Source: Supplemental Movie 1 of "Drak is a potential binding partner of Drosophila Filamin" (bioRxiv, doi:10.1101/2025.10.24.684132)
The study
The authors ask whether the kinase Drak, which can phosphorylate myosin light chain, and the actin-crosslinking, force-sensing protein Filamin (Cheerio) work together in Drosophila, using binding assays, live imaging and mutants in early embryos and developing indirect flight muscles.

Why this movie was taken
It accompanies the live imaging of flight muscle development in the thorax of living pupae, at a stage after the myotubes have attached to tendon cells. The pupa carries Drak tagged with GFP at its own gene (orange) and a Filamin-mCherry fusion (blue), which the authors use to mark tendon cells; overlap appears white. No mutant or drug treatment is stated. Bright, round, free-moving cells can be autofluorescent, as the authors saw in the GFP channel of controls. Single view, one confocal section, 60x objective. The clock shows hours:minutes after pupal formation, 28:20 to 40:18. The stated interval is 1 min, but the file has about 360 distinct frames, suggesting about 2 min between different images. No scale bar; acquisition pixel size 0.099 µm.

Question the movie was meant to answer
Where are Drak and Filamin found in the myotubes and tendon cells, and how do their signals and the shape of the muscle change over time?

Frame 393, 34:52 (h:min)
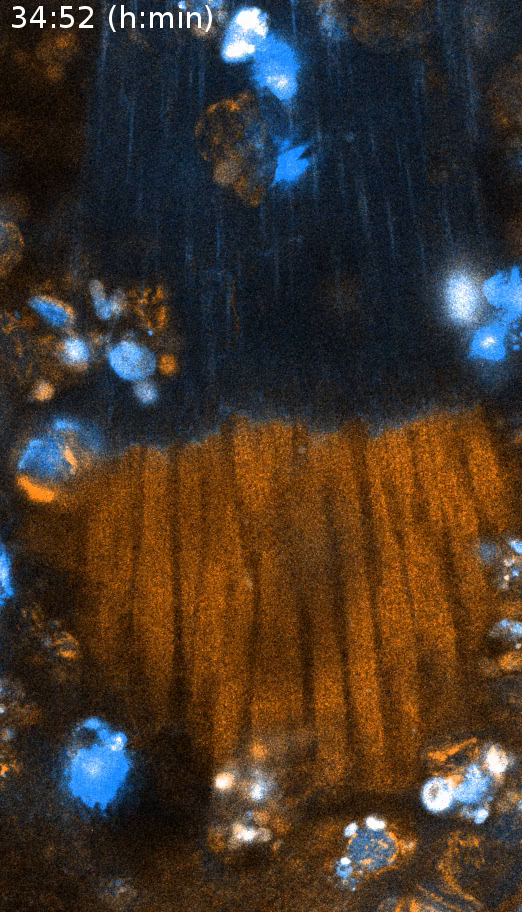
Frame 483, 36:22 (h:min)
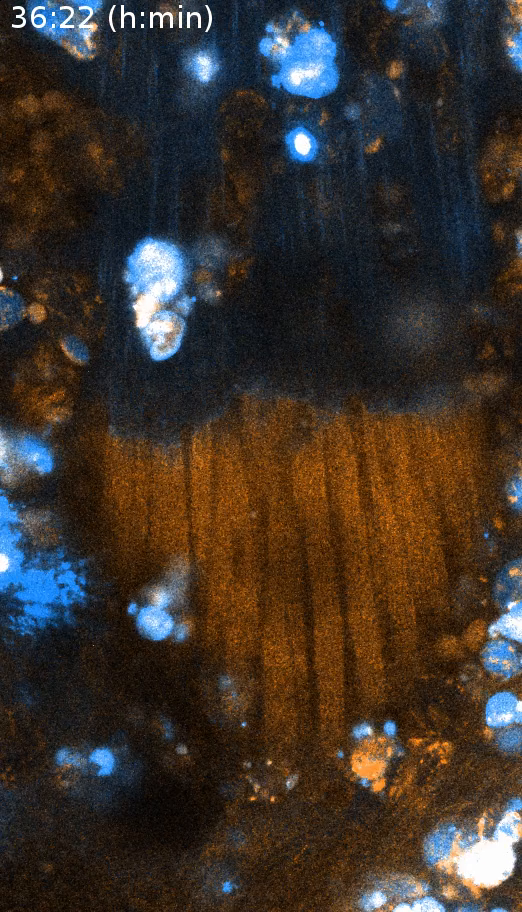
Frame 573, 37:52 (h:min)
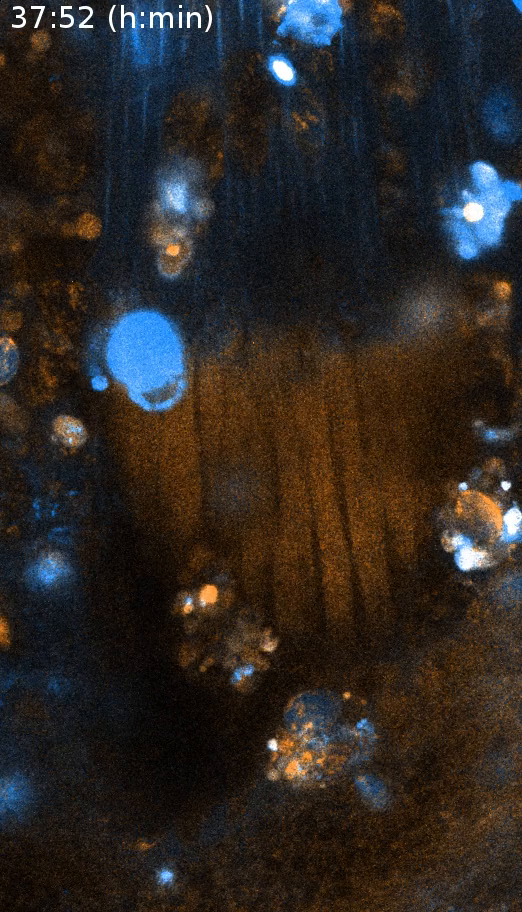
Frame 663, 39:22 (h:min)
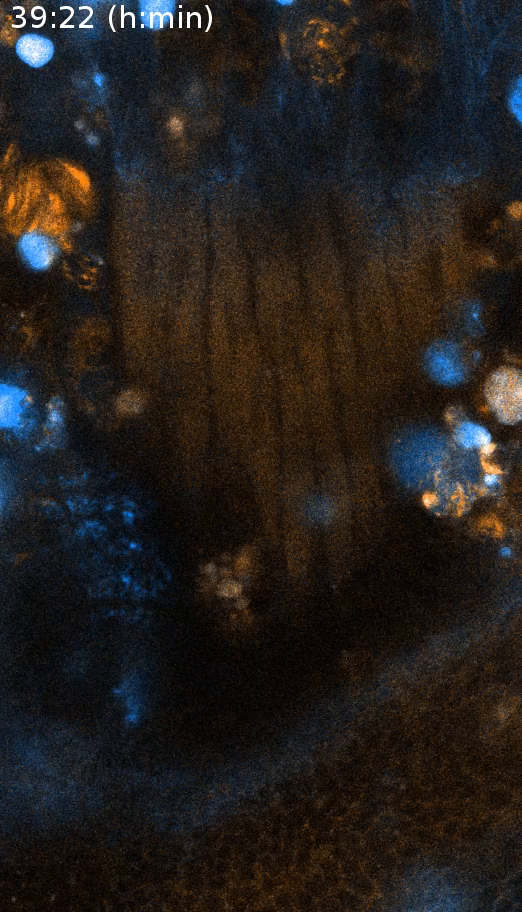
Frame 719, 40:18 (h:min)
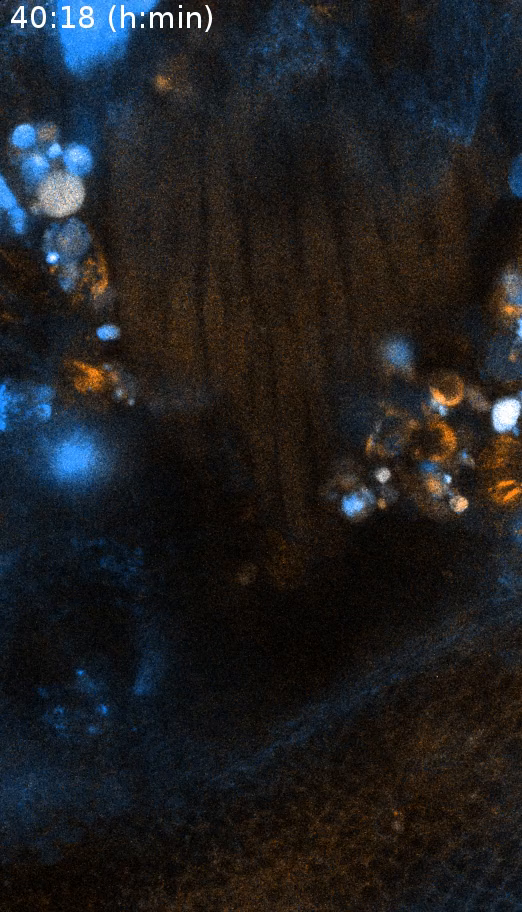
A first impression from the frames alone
Displacement toward the epidermis falls off with distance from the muscle, as in a tendon that is shortening. Between 36:22 and 38:14 three landmarks move toward the epidermal side by different amounts, judged by eye. The muscle tip moves farthest, the lodged clump clearly less, and the bright-cored body nearer the epidermis least. Rigid specimen drift would move all three equally. A gradient is expected if tendon extensions shorten from an anchored epidermal end while the muscle re-elongates. The notes treated drift and shortening as equally open, so this could separate them. The caveat is that the two bodies may crawl or slide, and the tip edge may shift as the section changes depth.

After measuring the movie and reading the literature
Flight-muscle tip and tendon move, surroundings stay
As one fly flight muscle lengthens again, its tip and the objects lying in its tendon move toward the skin while neighbouring tissue stays nearly still, so the image is not simply drifting, but only 4 of 8 tracked points lag behind the tip and their lag does not clearly grow with distance.

The strongest test of tendon shortening, its length measured to the epidermal anchor in depth, cannot be made here: the anchor is outside the image and there is one section of one pupa. The weaker test, whether movement falls off with distance from the muscle over every trackable object, came out mixed.

During pupal life the flight muscle compacts, stretching its tendon processes, then lengthens back toward the epidermis. The first reader saw three landmarks move by graded amounts between 36:22 and 38:14. Two of the three comparisons hold: the tip (87-108 px) and the clump (91-96 px) both move farther than the bright-cored body (74 px). The third does not hold in those frames: the clump keeps pace with the tip beside it, and its gap closes only just afterwards.

With 8 points on 7 objects, the gap to the tip falls for 4, stays for 3 and rises for 1 (a weak track) by frame 595; by frame 615 it has fallen for 7 of 8. But size of movement hardly follows distance from the tip (rank correlation about -0.19), and one right-hand body nearer the tip moves less than the bright core. Gaps between bodies, which do not depend on the blurred tip, also disagree: clump to bright core closes (129 to 112), right body to bright core opens (111 to 124). Kymograph velocities show a gradient before 37:04 and after 38:14 but none, or a slight reversal, in 37:04-37:40, and a flat profile again after 38:52.

What is firm is that rigid drift is not the explanation. Tendon bodies move at about 2 px per 2 min while the lower-right epidermis moves at about 0.25 and neighbouring objects have medians near zero, though single patches there scatter because they are partly moving cells.

Tendon shortening remains the likeliest account, mainly because it is already published: in PMC6005683 fibres lengthen threefold after 32 h while the tendon extensions shrink. The bodies, probably blood cells or debris, may slide or be pushed, and the tip becomes oblique, so they are poor strain gauges. Cause and mechanism are untested.

The source paper plots the junction's displacement (Fig. 6D) and draws the shortening (Fig. 1D); Fig. 7 and Fig. S4 cover an earlier stage. It does not report movement along the tendon in the passages read. What remains new is a set of tracks from one tendon and a drift control: low novelty and low interest.

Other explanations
Rigid specimen or stage drift: very unlikely as main cause (under 3%). For: none of the controls. Against: epidermis about -0.25 px/2 min against about -2 for tendon bodies. 
Bodies individually slide, crawl or are pushed by the tip: about 50% as a substantial contributor. For: displacements do not order by distance, some gaps between bodies open while others close, right and left bodies differ, bodies look like blood cells or debris. Against: after f525 all tracked bodies move the same way. 
Section depth change or an oblique tip alters the apparent tip: about 40% as a contributor. For: fitted tip width grows 3->13 px at x380 and 16->32 at x285, epidermis enters the view. Against: cannot explain the movement of the bodies, nor the closing of clump-to-bright-core gaps, which do not use the tip. 
Tendon and its epidermal end translate together without shortening: about 15%. For: near-equal tip and body movement in 525-595; the end is off-image. Against: gaps close before and after, and published staging shows shrinkage.

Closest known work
PMC6005683 (opened at keyword passages), nearest: after 32 h APF flight-muscle fibres elongate from about 150 to about 480 µm by 48 h and 'concomitantly, the tendon extensions shrink', fibres being directly on the epithelium by 72 h. Same process and stage. Differs: staged fixed samples, no displacement profile along the tendon. What is left as new here: only live tracks of objects in one tendon, with a drift control. 
PMC6453563 (opened at passages): long tendon extensions form during compaction, muscles later elongate; recoil after tendon cuts still high at 30 h. No re-elongation strain in the passages read. 
PMC5362613 (opened at passages): review; extensions elongate in response to compaction, muscle elongates back toward tendon cells. 
PMC4619581 (opened at passages): live attachment at about 18.5 h, earlier. 
PMC6795481 (opened): keyword search found no passage on tendon shortening. 
PMC13225219 (opened at passages): published version of the source.

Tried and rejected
Gradient-maximum tip tracking failed as the edge blurred. Path tracking of the tip hit its 3 px/sample limit, discarded. Structure-tensor velocities gave a nearly flat tendon profile of about -1 px/2 min, against a gradient; but they are biased low (synthetic peak 1.5 read as about 1.3), so not weighted. Short-lag patch tracking gave near-zero motion in the dim mid-tendon; I attribute this to temporal smoothing and noise, but did not prove it. Ridge tracing jumped between streaks. In my first draft I called the clump ordering confirmed and left out the filigree body; a check corrects both. Checks gave no result. Filamin filaments have no trackable nodes along their length.

